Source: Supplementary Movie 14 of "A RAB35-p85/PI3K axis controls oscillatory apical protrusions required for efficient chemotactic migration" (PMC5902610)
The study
The authors work with cultured mouse embryonic fibroblasts (MEFs) and other cells. They change the level of the small GTPase RAB35 and study circular dorsal ruffles (CDRs), ring-shaped, actin-rich protrusions on the upper cell surface, and cell migration.

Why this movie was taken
It combines RAB35 expression with a drug that inhibits the lipid kinase PI3K. The MEFs carry a doxycycline-inducible HA-tagged human RAB35. Four panels: top row, no doxycycline (-DOX); bottom row, doxycycline (+DOX, added 16 h before imaging) to induce RAB35; left column, vehicle (Ctrl); right column, the PI3K inhibitor LY294002 (20 µM, added 2 h before imaging). No PDGF is added. Imaging is phase contrast, with no fluorescent marker. The printed clock runs from 0 to 59 min; the methods give one image every 30 s, which fits the 120 frames. Scale bar 50 µm according to the matching figure; no length is printed in the frames.

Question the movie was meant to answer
How do the cell surface and edges behave over an hour in each of the four conditions, and does CDR formation differ between them?

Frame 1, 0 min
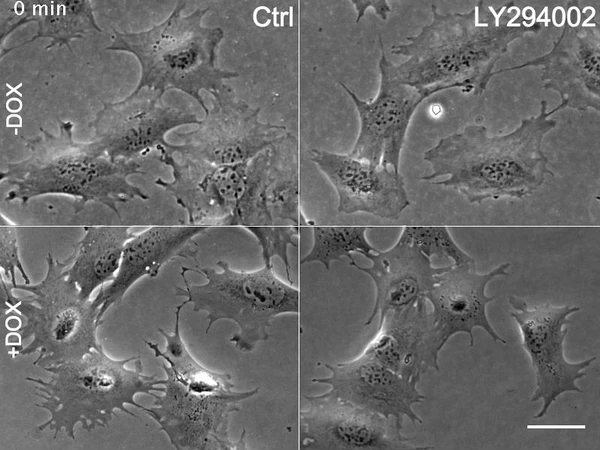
These mouse fibroblasts crawl by pushing actin against the plasma membrane at their edges while contractile fibres pull against adhesions to the substrate. In other work, growth factors such as PDGF activate PI3K, whose lipid product PIP3 helps switch on Rac and Arp2/3-driven branched actin. On the upper surface, this can build a circular dorsal ruffle, a ring of actin-rich membrane that typically travels and closes within minutes. RAB35, a small GTPase of the plasma membrane and endosomes, has been linked to PI3K signalling. With no PDGF added, the experiment asks whether raising RAB35 alone can start ruffling, and whether that needs PI3K activity. LY294002 also hits other kinases, including mTOR.

At the start, cells in all four conditions are attached and mostly well spread, with nucleoli visible in flat nuclei. Many edges curve inward between pointed extensions, as expected where contractile tension pulls membrane taut between anchored sites; some tapered tips may be retraction remnants. In the RAB35-induced vehicle panel, a few cell bodies are phase-bright, so probably thicker, and one cell has a long, thin, branched process. I see no unambiguous closed dorsal ring in any panel, but one frame cannot rule out such short-lived structures.

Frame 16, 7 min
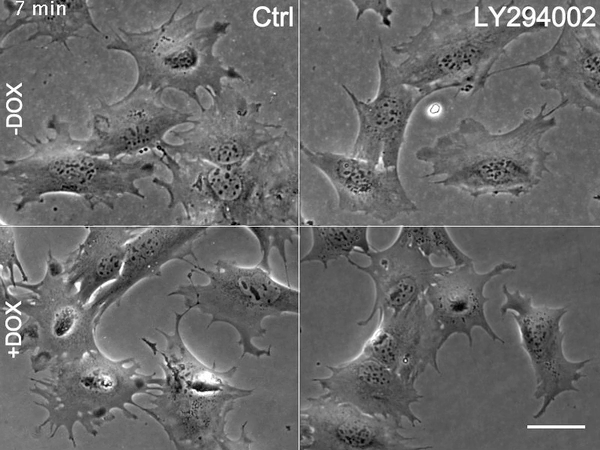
RAB35-induced cells without inhibitor already start dorsal ruffles, with no PDGF added. A large pale-centred ring opens at the far left by 5–6 min and is clumping inward at 7 min. A smaller ring near the upper margin of the same cell shows a pale centre at 6 min and is a dark spot by 7 min, while another opens beside its lower neighbour. This is what an actin-rich wall that rises and draws inward would look like.

Uninduced vehicle cells do this too, on a smaller scale. In a cell below the uppermost one, a marginal fold at 2 min becomes a dark patch, then a small bright-centred body at 5–6 min, and is gone by 6.5 min. Closure therefore occurs without RAB35 induction.

The PI3K inhibitor has not stopped protrusion. The isolated induced cell pushes a flat flap from one corner, mostly in the first few minutes, then its sides turn concave between pointed tips, probably as contraction pulls against new adhesions. An uninduced inhibited cell advances a broad lobed edge. Either actin here is driven by routes that need little PI3K, or inhibition is incomplete.

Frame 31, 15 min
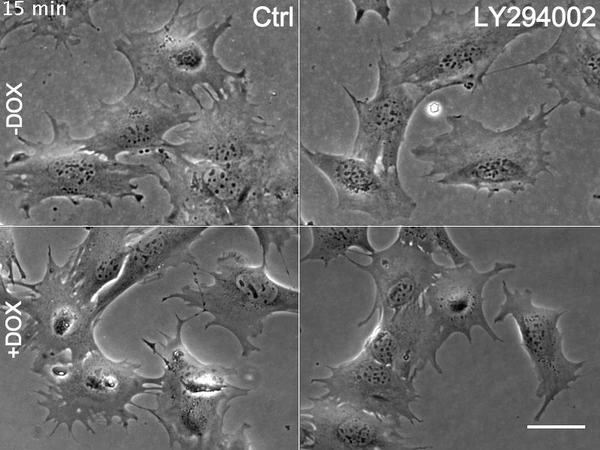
The RAB35-induced cells without inhibitor now take several dorsal ruffles through to closure, with no PDGF added. In the two neighbouring cells on the left, broad, pale-centred patches near the margins shrink and darken, as expected if actin-rich walls draw inward. One is a compact phase-bright body from about 12 to 14 min and is largely gone by 15 min, when its neighbour develops a bright centre. Patches at the upper and lower margins condense and vanish by about 14–15 min, and the cell with the branched process closes a patch to a bright dot by 10 min, then opens another ring at 12 min. Initiation is thus local and repeated. The bright bodies are probably macropinosomes, though phase contrast cannot prove they are sealed.

Uninduced cells without inhibitor mostly make short, dark folds at their edges. One folded margin yields a small ring that moves about 15 µm inward by 10 min, stays near the nucleus and disappears by 14 min, either a small ruffle, a macropinosome or debris. Inhibited cells keep reshaping their margins without comparable closure, even with RAB35 induced. This fits RAB35 promoting dorsal ruffles through PI3K, though one field per condition is thin evidence.

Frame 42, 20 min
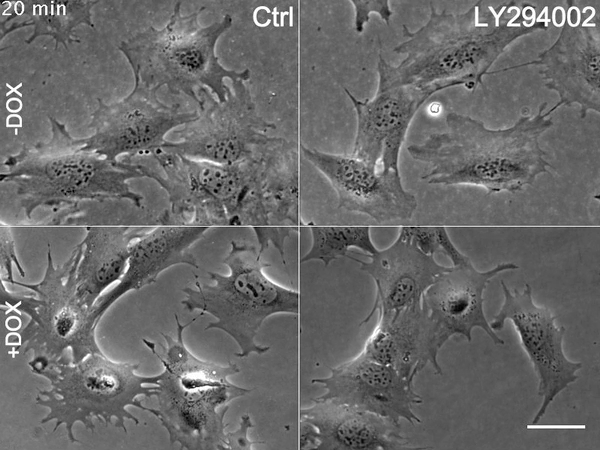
The RAB35-induced cells without inhibitor are making dorsal ruffles repeatedly. In the left-hand pair, the bright-centred ring shrinks to a small dark remnant by 16 min and is lost by 17 min. After a quiet spell, a dark patch forms near the same margin at about 19 min and opens into a ring with a pale centre by 20 min. The new ring lies a little away from the old one, so the margin stays competent while each ruffle starts locally, probably after actin and its activators reset.

The cell with the long branched process does something similar. A bright body near its base gives way to a compact bright dot that persists for minutes, better evidence for an internalised macropinosome, and another dark patch rises there at about 19 min and spreads.

Uninduced vehicle cells also close a ruffle. Beside the uppermost nucleus a dark patch rises at 16–17 min, condenses by 18–19 min, becomes a tiny ring and is nearly gone at 20 min, so the basal cells run the same cycle. Inhibited cells still move their edges, including a dark fold on the isolated cell's flap, but I see no ring there.

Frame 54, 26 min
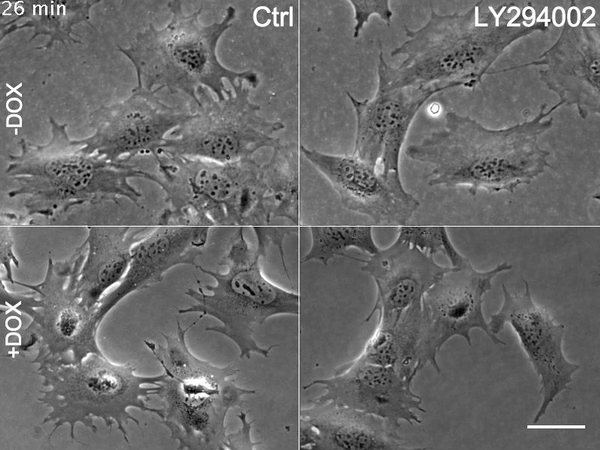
The ring that opened at 20 min in the left-hand RAB35-induced pair without inhibitor runs its full course: its walls draw together by 21 min, it becomes a compact phase-bright body at 22 min, shrinks to a dark remnant around a bright dot at 23 min, and is nearly gone by 24 min. A life of about five minutes fits an actin wall that assembles, closes inward and disassembles, probably trapping fluid.

Ruffling also spreads to other cells in this panel. In the upper-right cell, broken dark folds beyond the nucleus gather from 22 min into a broad patch that is darkening by 26 min. A dark arc rises at the far left from about 24 min, a patch beside a nucleus opens into a small ring at 25 min and condenses by 26 min, and the elongated cell forms a curved fold. Staggered timing argues against one shared trigger.

Uninduced vehicle cells make a long marginal fold and a thickening fold between two lower cells; a pale ring-like feature among crowded cells is ambiguous. With inhibitor I see no closing ring, yet the isolated induced cell pushes its flap up to its neighbour's process, so protrusion continues.

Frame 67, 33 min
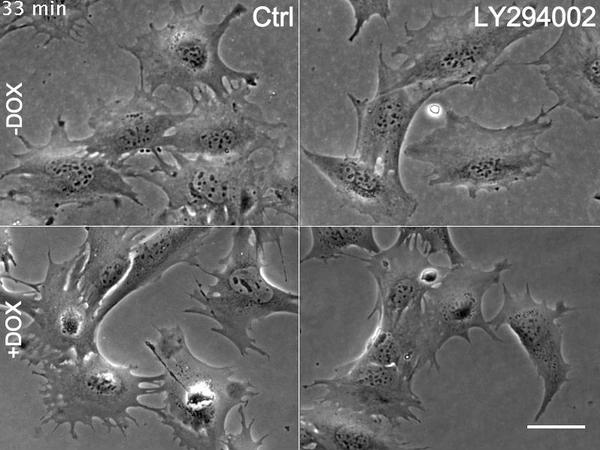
The RAB35-induced cells without inhibitor keep closing dorsal ruffles on independent schedules. In the upper-left cell, a pale-centred ring opens by 27 min, condenses at 28 min, is a compact dark spot at 30 min and is gone by 31 min. In the upper-right cell, the broad patch contracts from 27 to 29 min and leaves a bright dot that is still there at 33 min, probably a macropinosome. The far-left arc gains a bright centre near 30 min, then darkens. The cell with the branched process replaces pointed tips with a blunt lobe.

Uninduced vehicle cells close two ruffles of their own. A fold between two lower cells shrinks to a small bright-rimmed ring by 29–30 min and vanishes, and in a cell below the uppermost one a speckled patch condenses into a dark crescent at 32 min and is gone by 33 min.

In the induced, inhibited cells, where two cells meet, a faint patch at 28 min becomes a dark body with a bright rim by 30 min, then a bright ring around a dark centre at 33 min. This could be a dorsal ruffle made despite LY294002, or a local rounding or bleb. The uninduced inhibited cell's lobe creeps on toward its neighbour without a ring.

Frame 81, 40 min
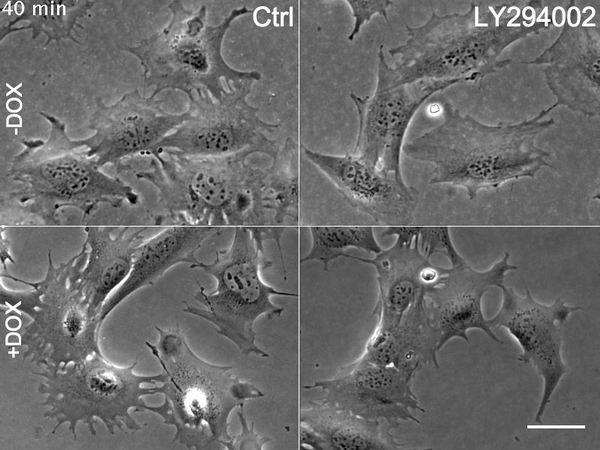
The uninduced cells without inhibitor build another dorsal ruffle. In the uppermost cell, a dark fold appears beyond the nucleus by about 36 min and resembles a small pale-centred ring at 40 min, although closure is not yet shown. The lower-left cell also raises dark folds at several margins from about 39 min, probably new bursts of branched actin.

The RAB35-induced cells without inhibitor are comparatively quiet, with one clear cycle: between the left-hand pair a dark patch gathers at 34–35 min, becomes a compact phase-bright body at 36 min and is a speck by 37 min. Dark patches in two lobes of the cell with the branched process persist without obvious closure. Its body contracts into a compact, very bright mound, probably by thickening or rounding, which is not itself a dorsal ruffle.

In the induced, inhibited cells, the bright-rimmed body is still there at 40 min, more than ten minutes after it appeared, as long as or longer than most induced rings last. Such persistence suits a rounded body or bleb, or a ruffle that fails to resolve. The uninduced inhibited cell's lobe has now advanced about 20 µm from its starting point to its neighbour's edge, without a ring.

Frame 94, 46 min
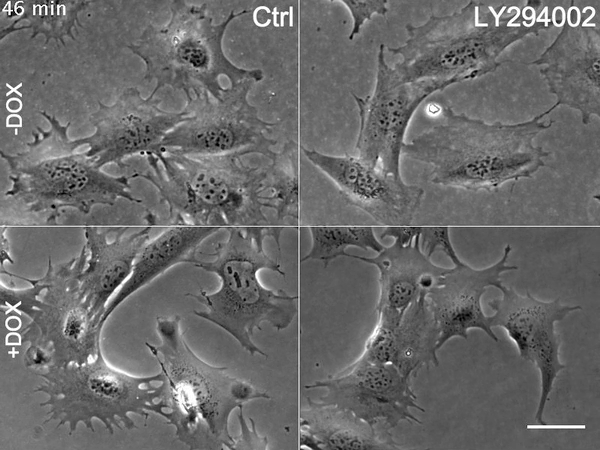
The RAB35-induced cells without inhibitor resume the full dorsal ruffle cycle after their quiet spell. In the lower-left cell, a dark patch near the contact with its neighbour spreads by 42 min, condenses at 43 min, becomes a compact phase-bright body at 44 min and by 46 min has left only a bright dot, probably a macropinosome. A second ring rises at the far left from about 43–44 min and is darkening inward. In the cell with the branched process, the patch in the upper lobe only condenses slowly while the lobe narrows, so it is probably thickened cytoplasm under contraction.

In the uppermost uninduced vehicle cell, the ring shrinks to a dark spot by 42 min and then fades, and a new fold forms beyond the nucleus at 46 min. RAB35 therefore probably changes frequency rather than permitting the event.

In the induced, inhibited cells, the bright-rimmed body collapses at 41–42 min, and a smaller dark, rimmed body forms at the same spot from 43 min. In macrophages, LY294002 leaves ruffling intact but blocks sealing, so rounded ruffles fall back into the surface (PMC8355319). That would fit here, but a recurring bleb would too. A flap also advances into a nearby intercellular gap.

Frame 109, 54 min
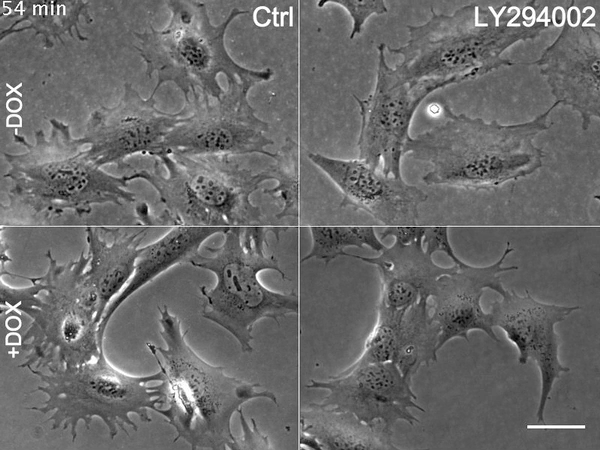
The RAB35-induced cells without inhibitor keep running overlapping dorsal ruffle cycles. The far-left ring draws in to a compact remnant by 48 min and fades over the next few minutes. As it fades, the upper-left cell opens a pale-centred ring near its margin at 48 min, which breaks into dark patches, re-forms by 50 min, is a compact dark body by 51 min and is gone by 54 min. Beside the nearby nucleus, scattered dark patches organise into a ring at 51 min that is shrinking by 53 min. The cell with the branched process instead narrows its blunt lobe into a spiky tip around a dark core, probably contraction winning over protrusion.

The uppermost uninduced vehicle cell is just as active. Beyond its nucleus one ring opens at 47–48 min, condenses to a dark crescent at 50 min and is gone by 51 min; a second patch rises at once and is a compact dark body at 54 min. One basal cell can thus recur every few minutes, so differences between cells may rival the RAB35 effect.

In the induced, inhibited cells, the re-formed body shrinks and vanishes by 49 min, which does not separate closure from bleb retraction. The uninduced inhibited cell broadens contact with its neighbour, without a ring.

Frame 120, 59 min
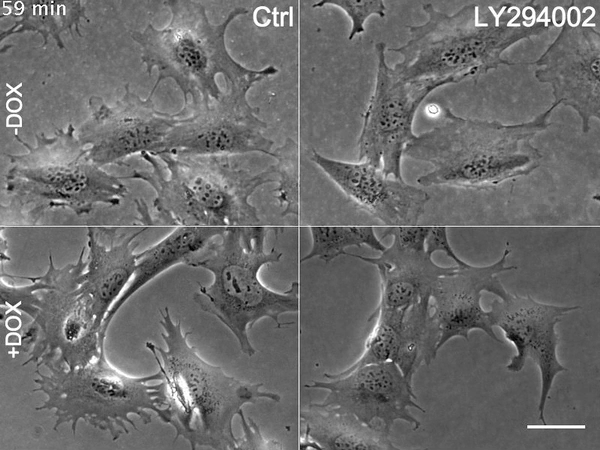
The RAB35-induced cells without inhibitor finish one dorsal ruffle and start others. The small ring beside the upper-left nucleus breaks into bright bodies by 55 min, is a bright cluster at 56 min and has dispersed to dots by 57 min, probably fluid trapped in macropinosomes. New dark patches then rise at the far end of the elongated cell from about 57 min and at the far left by 58–59 min, and the upper-right cell spreads a thin flap.

Uninduced vehicle cells again close ruffles. The uppermost cell's dark body is gone by about 55 min, and a fold between two lower cells becomes an irregular bright body at 57 min, a dark dot at 58 min and is gone by 59 min. RAB35 therefore appears to raise the frequency of a basal process, and only modestly in these fields.

With inhibitor, the isolated induced cell extends a small dark-tipped flap, but no new ring appears in either panel. Over the hour, the scarcity of rings in both inhibited panels fits PI3K being needed for dorsal ruffling with or without added RAB35, though LY294002's off-targets and single fields limit the claim.

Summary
Fibroblasts build dorsal ruffles by pushing branched actin against their upper membrane, while adhesions and contractile fibres shape their edges. In other work, PI3K's lipid product PIP3 helps activate Rac and Arp2/3 upstream of this actin. Here RAB35-induced cells without inhibitor, given no PDGF, raised dark patches that opened into pale-centred rings, drew inward to compact bodies and dispersed, typically within about 3 to 10 minutes. About 16 such cycles can be followed over the hour, at staggered times in different cells, with a burst in the first 16 min and only one clear cycle at 33–40 min. Bright dots left at closure, some lasting minutes, were probably macropinosomes. Uninduced vehicle cells ran about eight cycles: one at 2–6 min, one at 16–20, two at 27–33, three in the uppermost cell between 35 and 55, and one at 55–59 min. With LY294002, uninduced cells reshaped edges without a clear ring. Induced, inhibited cells kept protruding, and produced one bright-rimmed body that appeared at 28–33 min, collapsed at 41–42 min, re-formed smaller and was gone by 49 min.

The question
Partly answered. All four conditions remodelled their edges throughout, so RAB35 induction is not needed for peripheral protrusion and inhibition does not abolish it. CDR-like cycles were about twice as frequent in RAB35-induced vehicle cells as in uninduced vehicle cells, ambiguous and confined to one site in induced, inhibited cells, and not clearly seen in uninduced, inhibited cells. This favours RAB35 raising the frequency of a basal process that depends on PI3K in both states. The counts were made by eye; one field per condition, unequal cell crowding, one very active uninduced cell, no actin marker and LY294002's off-targets prevent a firm conclusion. The authors' report that RAB35 fails to promote CDRs in MEFs lacking the PI3K subunit p85 is better evidence for the PI3K step.

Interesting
First, dorsal ruffles recur near the same margins after pauses of minutes, with and without RAB35 induction. Fibroblasts in serum also form CDRs spontaneously, often at 5–6 min intervals, in keeping with an excitable or otherwise active actin system (PMC4289068). Sure of recurrence, unsure of mechanism; imaging PIP3 and F-actin reporters together would show whether PIP3 resets before each cycle, and whether RAB35 shortens the recovery or lowers the threshold.

Second, a rimmed body rises, collapses and re-forms at one cell–cell contact despite LY294002, over about 20 min. In macrophages, LY294002 blocks sealing but not ruffling, and spherical ruffles collapse back into the surface (PMC8355319), so this could be an unsealed ruffle, or a bleb; low confidence. An actin marker with a fluid-phase dye would distinguish them.

Third, inhibited cells in both panels still reach their neighbours: the isolated induced cell's flap by about 23–30 min, and an uninduced cell's lobe, after advancing about 20 µm, by about 40 min, although dorsal rings are scarce. Peripheral and dorsal actin may therefore depend differently on PI3K; good confidence in the observation, low in the inference. Measuring edge velocity and ring frequency in the same cells across inhibitor doses would test this.

